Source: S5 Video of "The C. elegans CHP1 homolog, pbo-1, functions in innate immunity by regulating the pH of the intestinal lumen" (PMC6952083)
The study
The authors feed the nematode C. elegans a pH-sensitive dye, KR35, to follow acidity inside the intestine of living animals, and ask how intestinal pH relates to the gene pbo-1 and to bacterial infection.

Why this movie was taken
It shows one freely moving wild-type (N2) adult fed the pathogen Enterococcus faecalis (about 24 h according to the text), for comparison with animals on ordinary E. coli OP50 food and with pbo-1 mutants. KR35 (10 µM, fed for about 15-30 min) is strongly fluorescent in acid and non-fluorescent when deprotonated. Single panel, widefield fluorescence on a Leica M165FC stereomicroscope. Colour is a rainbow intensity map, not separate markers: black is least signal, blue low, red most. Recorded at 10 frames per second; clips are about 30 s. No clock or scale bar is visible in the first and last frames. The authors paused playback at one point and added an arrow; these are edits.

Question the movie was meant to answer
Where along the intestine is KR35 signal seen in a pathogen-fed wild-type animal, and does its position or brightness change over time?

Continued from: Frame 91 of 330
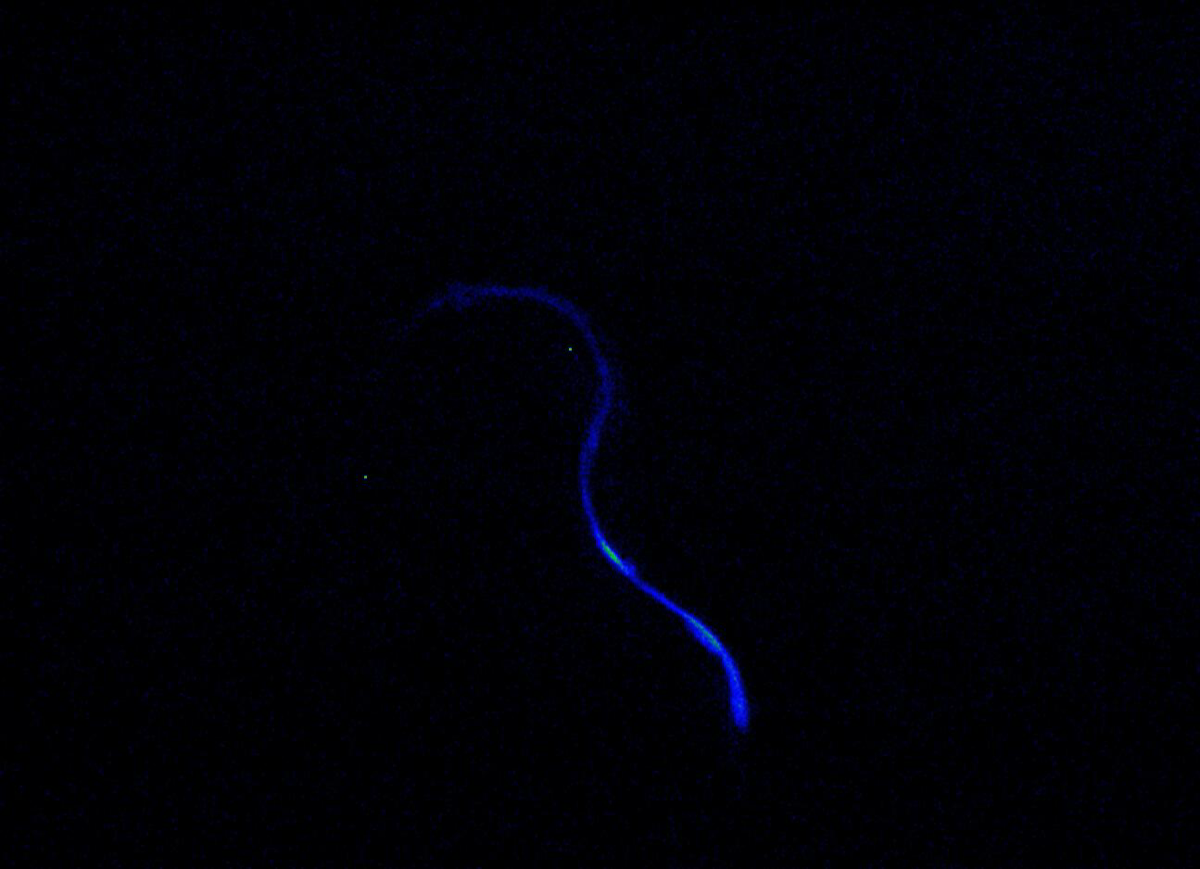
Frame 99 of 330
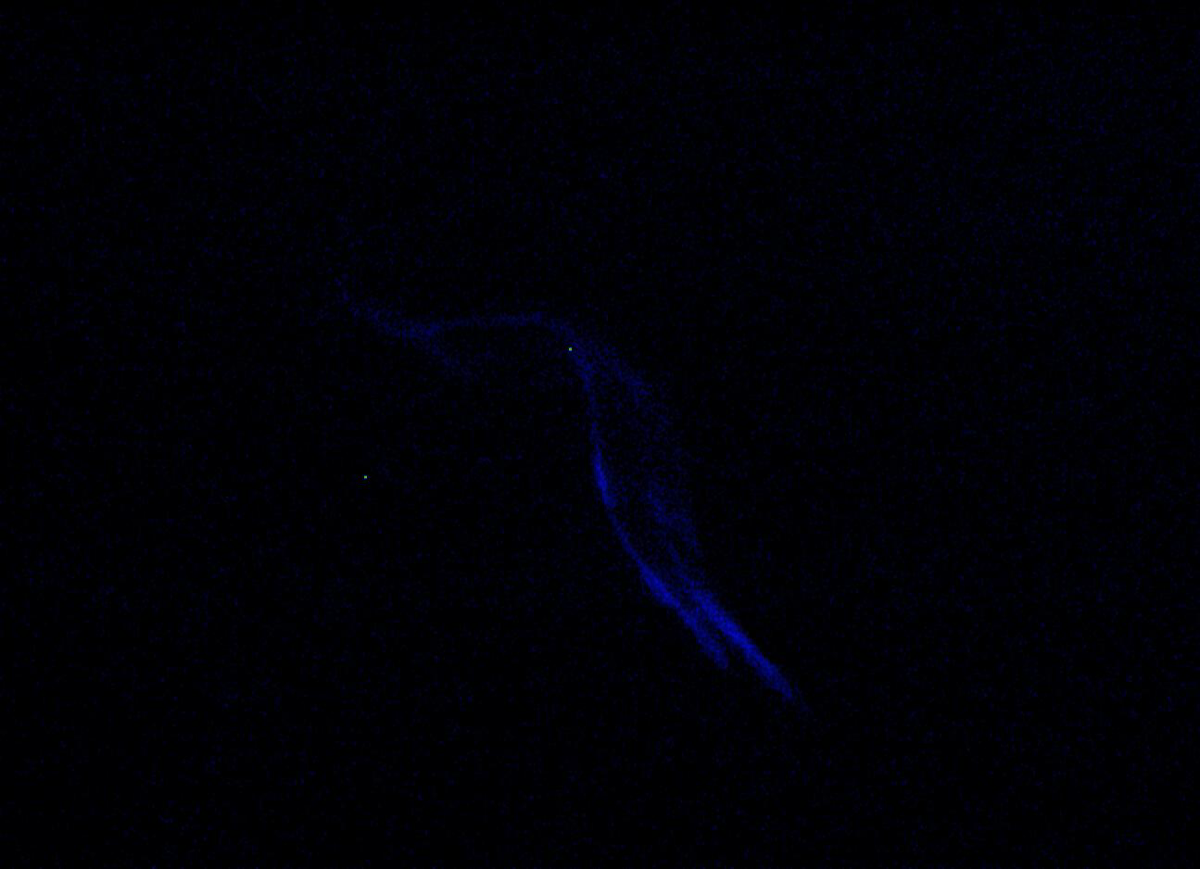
The worm is crawling forward, and its gut's acid pattern rides along unchanged. Over about 0.7 s the body-wall muscles carry the brighter tip forward by roughly a tenth of the visible length, along the path the body had just taken. The dimmer end meanwhile unbends and curls the opposite way, starting a new bend. Such alternating swings are typical of a foraging head, which further supports reading the KR35-rich gut as posterior.

Until the last step, both rich stretches stay at mid-scale with constant spacing even as the bends around them straighten. Posture alone therefore does not strongly alter them here, and no peak travels along the lumen. A small side bulge just behind the forward stretch also keeps its place, so it is probably anatomical, perhaps a widened or folded part of the gut.

The final loss of signal affects two matching outlines offset by a common shift. The plate probably moved, so this is neither a reversal nor alkalinization.

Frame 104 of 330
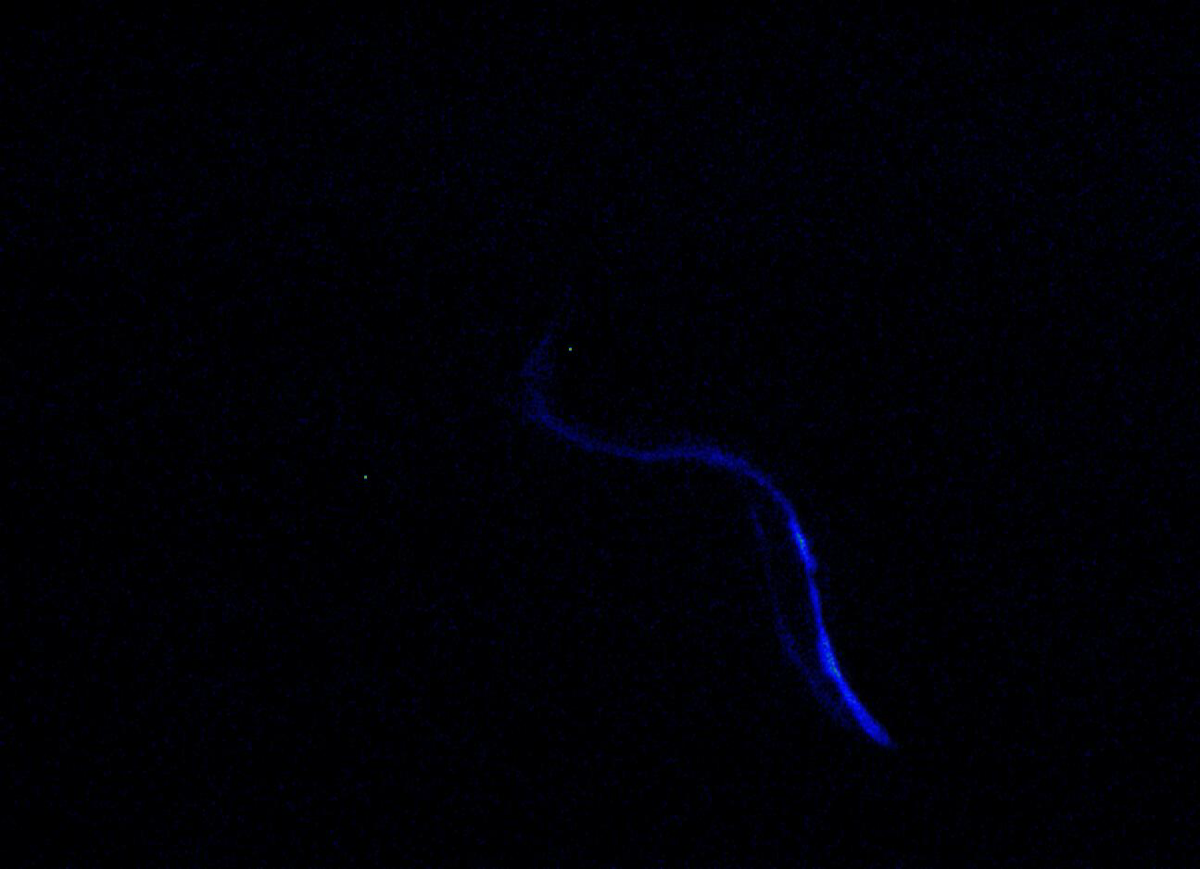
The gut's acid pattern survives the last displacement. Both KR35-rich stretches return to mid-scale within 0.1 s, too fast and too uniform for protons to have left and re-entered the lumen, so the preceding loss was blur rather than alkalinization. They then keep their spacing and their distances from the presumed tail, with the small bulge still just behind the forward stretch. The anterior half stays low.

The body-wall muscles continue a slow forward crawl. The presumed head swings from pointing away from the track into a tighter curl, while the sharp mid-body bend rounds out. The larger sideways steps move the whole animal together and are probably further plate shifts. Another leaves a faint second outline at the end, with modest dimming all along the body, again probably not a pH change.

The roughly 10 s seen so far cover only about a fifth of a usual defecation cycle, so the absence of a travelling acid peak does not show that the rhythm is lost.

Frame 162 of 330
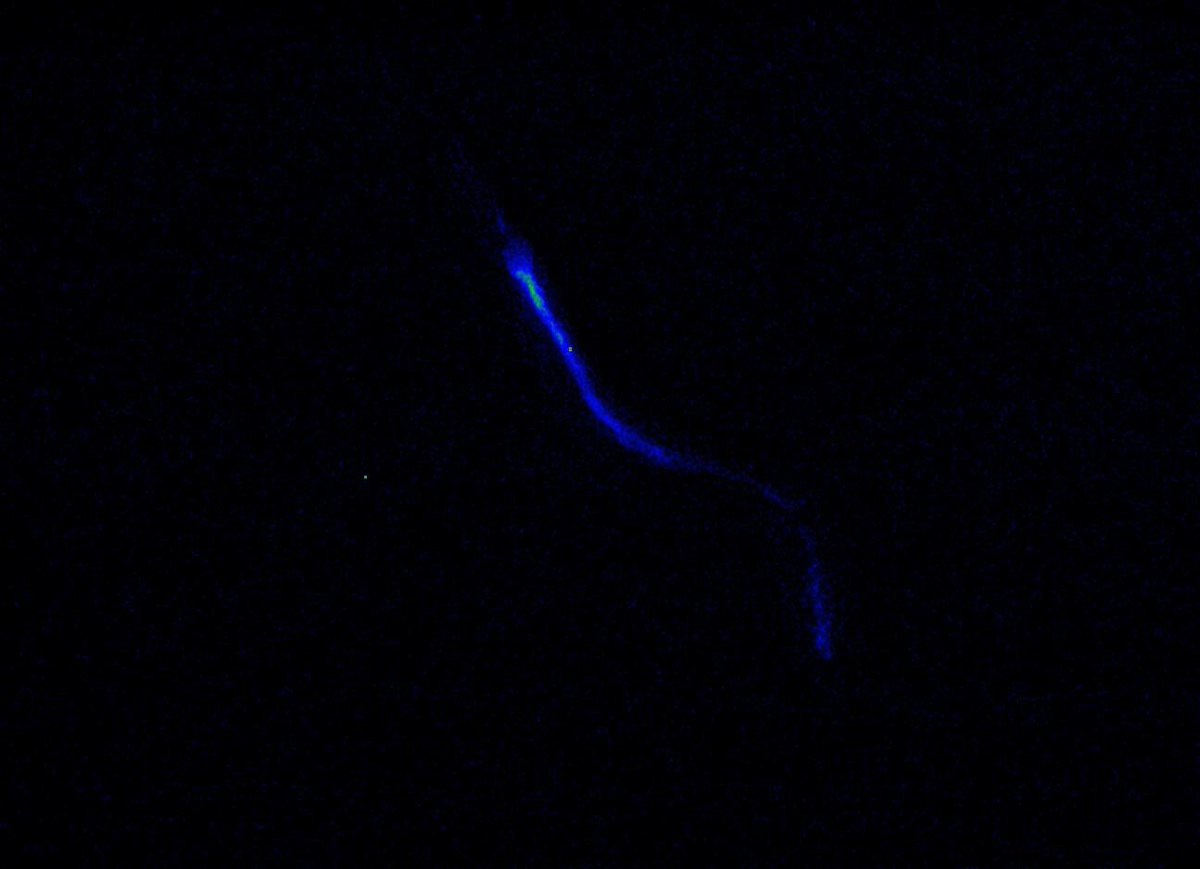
The intestine is now carrying its acidic signal from tail to head, the first travelling change here. KR35 first rises near mid-body, then both rich stretches of the rear gut fade while the peak crosses the front half in about half a second and fills the most anterior gut; the whole passage takes just under 2 s. Opposite changes within one nearly still body rule out simple blur. The peak stops at the faint swelling where the authors' arrow points. The swelling itself brightens with the wave, so it is probably the wide first ring of gut cells, with the unlit pharynx ahead. This settles the dim end as the head.

As the wave runs, the tail draws toward a nearly stationary head and the body shortens by about 7%. This is probably the posterior body-wall contraction that opens the defecation cycle. In earlier work, a calcium wave runs forward through the gut in that cycle, and every 50 s or so the posterior KR35 signal moves to the anterior gut (PMC9374441). Proton movement across the gut membranes probably contributes, but contracting rear muscles pushing luminal dye forward would look similar.

The signal appears to dwell at the front for about 4 s, but 3 s of that is one frozen image; the animal itself held it for somewhat under 1 s. The earlier stable posterior pattern was therefore probably the phase between waves.

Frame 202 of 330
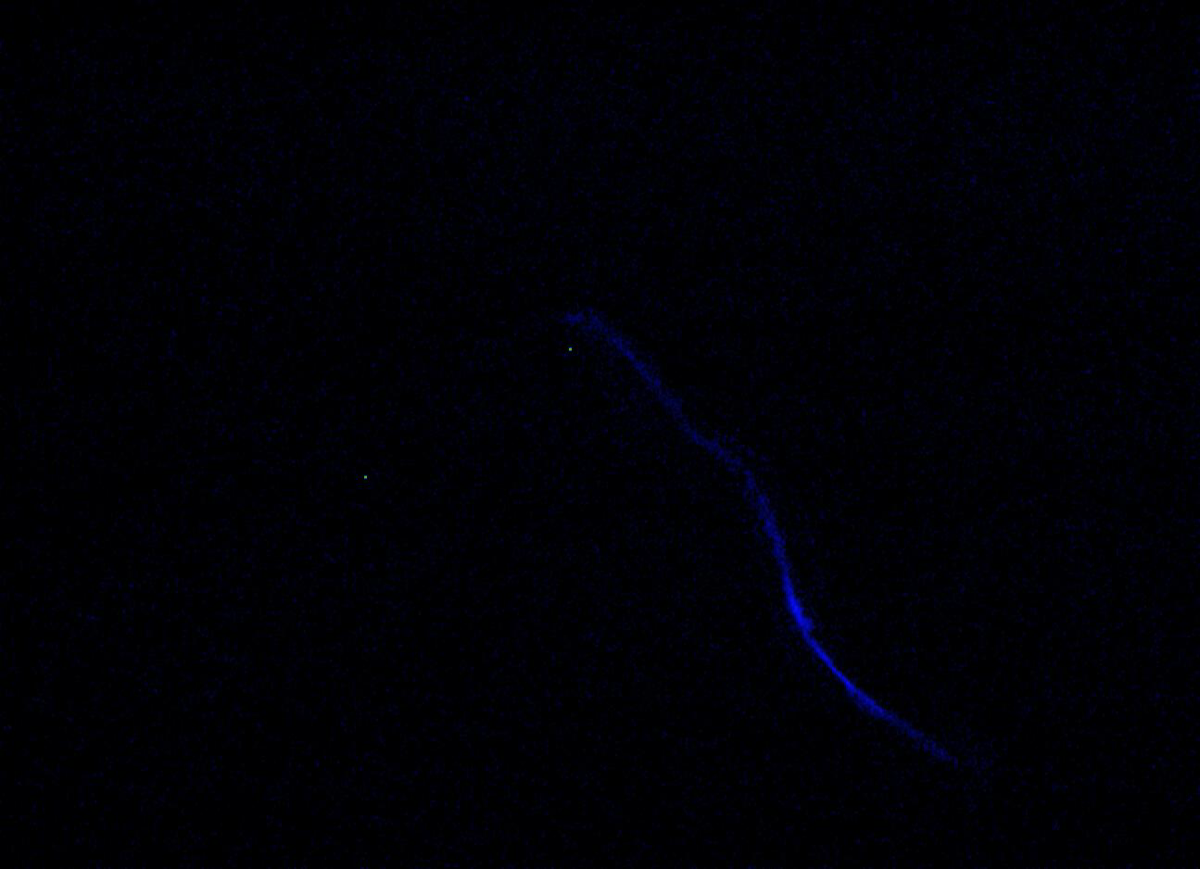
The intestine is now returning its acidic signal from head to tail and probably finishing a defecation cycle. Within about 0.7 s the KR35 peak behind the pharynx loses its mid-scale core and signal spreads back. The peak reaches the posterior half, where the small side bulge is visible again, about 2 s after the return begins, and the gut behind it refills more slowly. The front gut fades as the rear brightens, so blur cannot explain it. Gut cells in front may remove or buffer luminal protons while acidity recovers behind, but contents flowing back, with dye, would look similar.

The worm reverses for about 1.5 s as the return starts, while its shortened body lengthens again. Shortly before the end of the return, the compact signal at the tail tip drops by about half within 0.1 s. A very faint patch then stays on the agar as the tail pulls forward away from it. This is probably gut content expelled by the enteric muscles, carrying some dye. The worm then crawls forward and its body straightens. In earlier work, backward movement peaks between the posterior and anterior contractions and forward movement follows expulsion (PMC4657007), which this order resembles.

Posterior signal remains below its mid-scale level before the wave, and the hindmost gut stays nearly dark. Incomplete re-acidification, lost dye or focus could explain that.

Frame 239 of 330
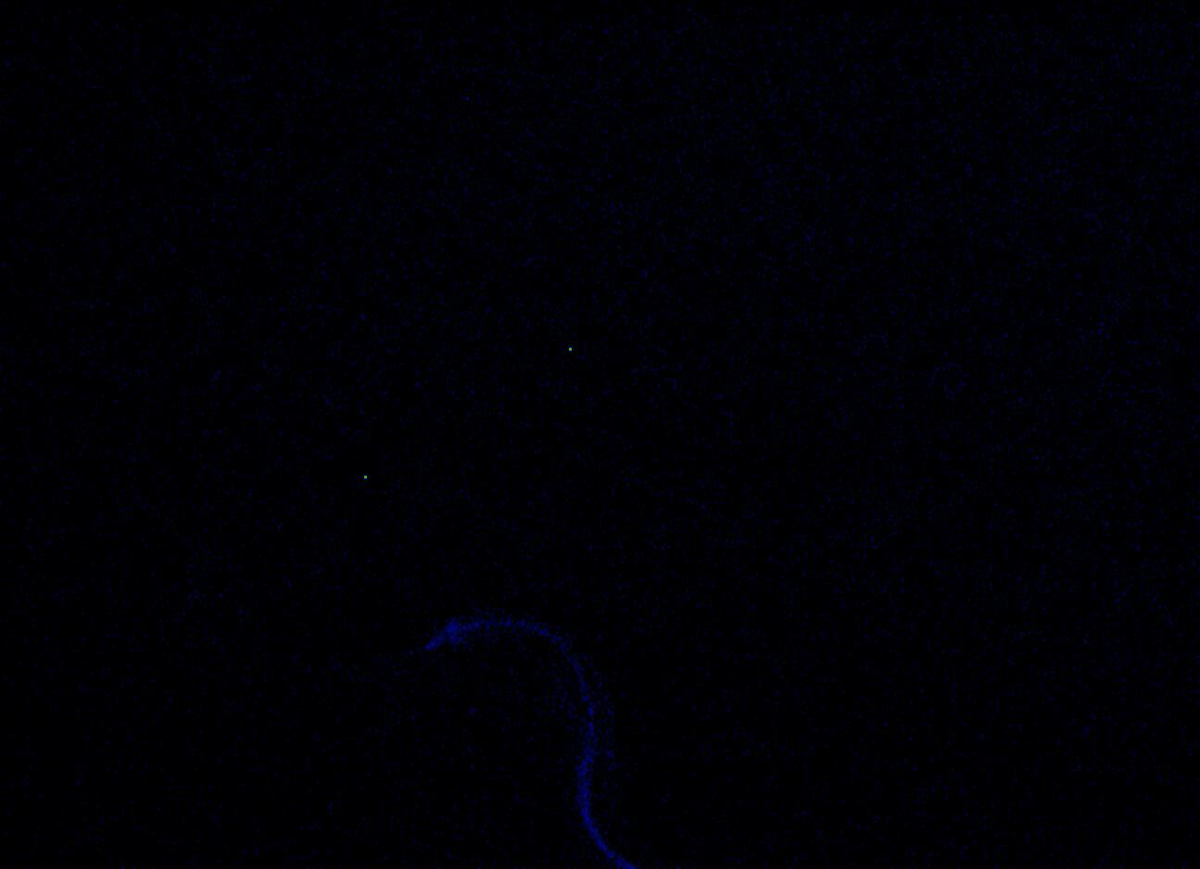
The intestine has settled back into its between-wave pattern: KR35 signal stays in the posterior gut while the front remains weak. For about 3 s the rear signal, with the small side bulge at its forward end, keeps its place along the body as the surrounding bends change. No new peak travels forward, as expected so soon after a wave if the usual 45-50 s defecation rhythm holds. The gut behind the bulge refills, rising by about half early in the interval, but stays near the top of the low range. The hindmost part, which was bright before the wave, remains much weaker. Slow re-acidification would explain that, but so would dye lost by expulsion or a focus change.

The faint patch left behind the tail stays put until an abrupt displacement takes it out of view. That displacement carries the whole body by about a quarter of its length in 0.3 s with its shape kept, so the plate probably moved. The body-wall muscles then drive about 2 s of forward crawling: the head sweeps from side to side and the tail follows the body's path.

A final abrupt shift preserves the front bends, so the plate probably moved again. The rear gut is now out of view, and its missing signal says nothing about pH.

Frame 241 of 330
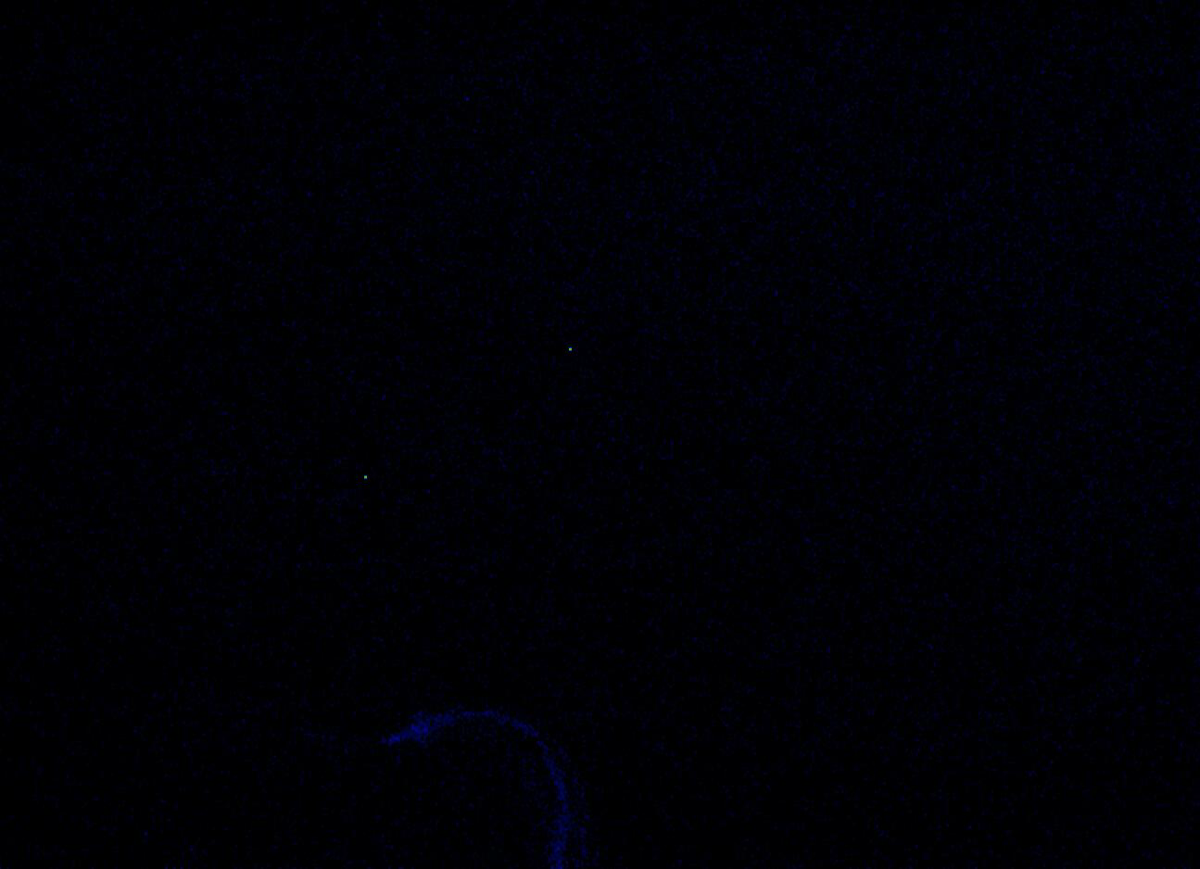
The front of the intestine stays weakly fluorescent, with no new acid peak arriving behind the pharynx. The visible gut fades and recovers within 0.2 s, while two offset outlines of the same body are blended, so proton transport is an unlikely cause. Once the outline sharpens, the faint swelling near the head is back close to its previous low level, with a still fainter, narrow tip ahead of it. The swelling brightened with the acid wave and is dim again now, as expected for the first ring of gut cells between waves, although its weak signal could be leftover dye or autofluorescence rather than acidity.

The body-wall muscles probably did not cause the move. The head and the bend behind it shift together, mostly sideways to the head's direction, with their shape preserved, so this is most likely another plate movement. Even less of the body is now in view, and the posterior gut, where the signal had settled after the wave, cannot be assessed.

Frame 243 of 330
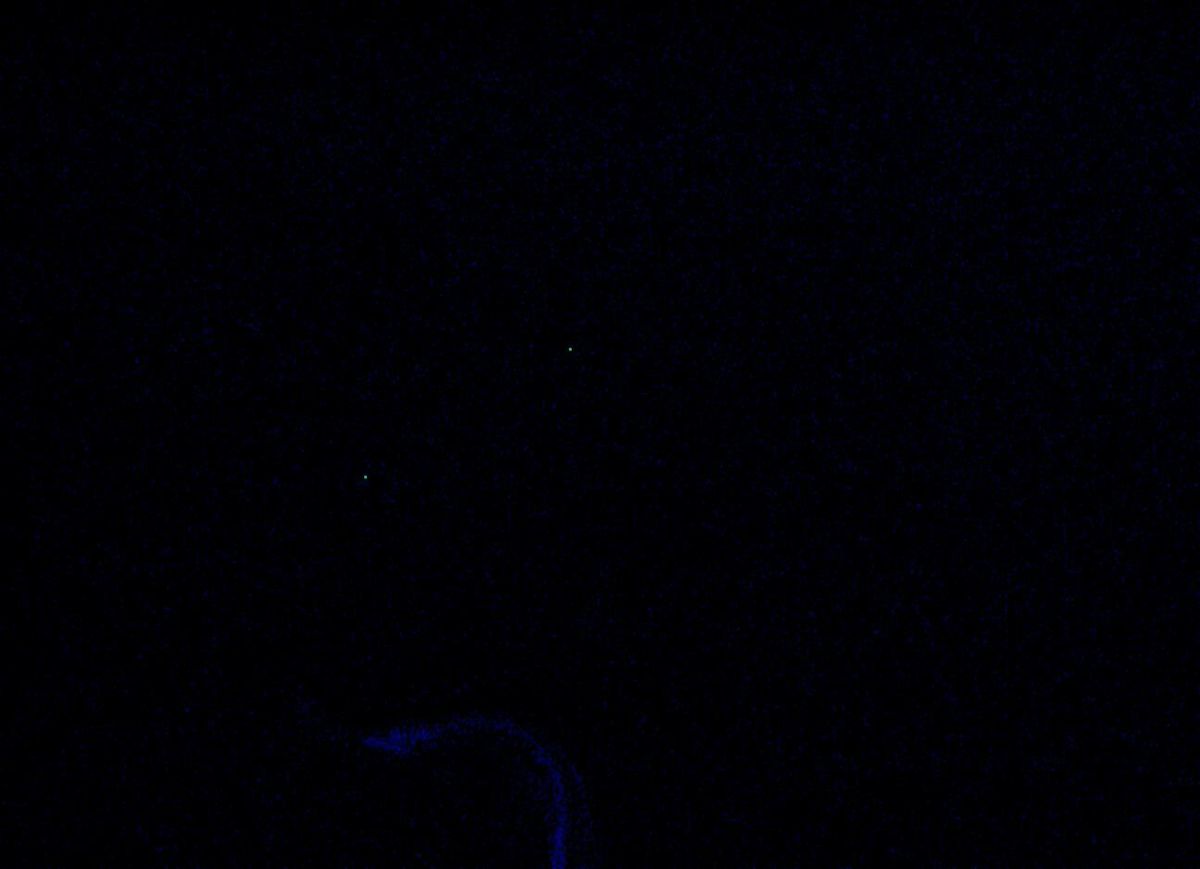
The worm is crawling forward again, while the front of its intestine stays weakly fluorescent. Over 0.2 s the swelling near the head advances by a short distance. The large bend behind it stays almost in place and flattens slightly, so the body is sliding along its own track. That pattern points to the body-wall muscles rather than another plate shift. The very faint tip swings toward the opposite side, probably a foraging head movement, though it is close to the noise.

The swelling's outline becomes blunter, but its KR35 signal stays near the bottom of the scale and no peak arrives from behind. This is more likely a slight change in posture or rotation than an acid event. The swelling is continuous with the gut signal and ends abruptly in front, which fits the wide first ring of intestinal cells with the pharynx in the dim stretch ahead. The posterior gut remains out of view.

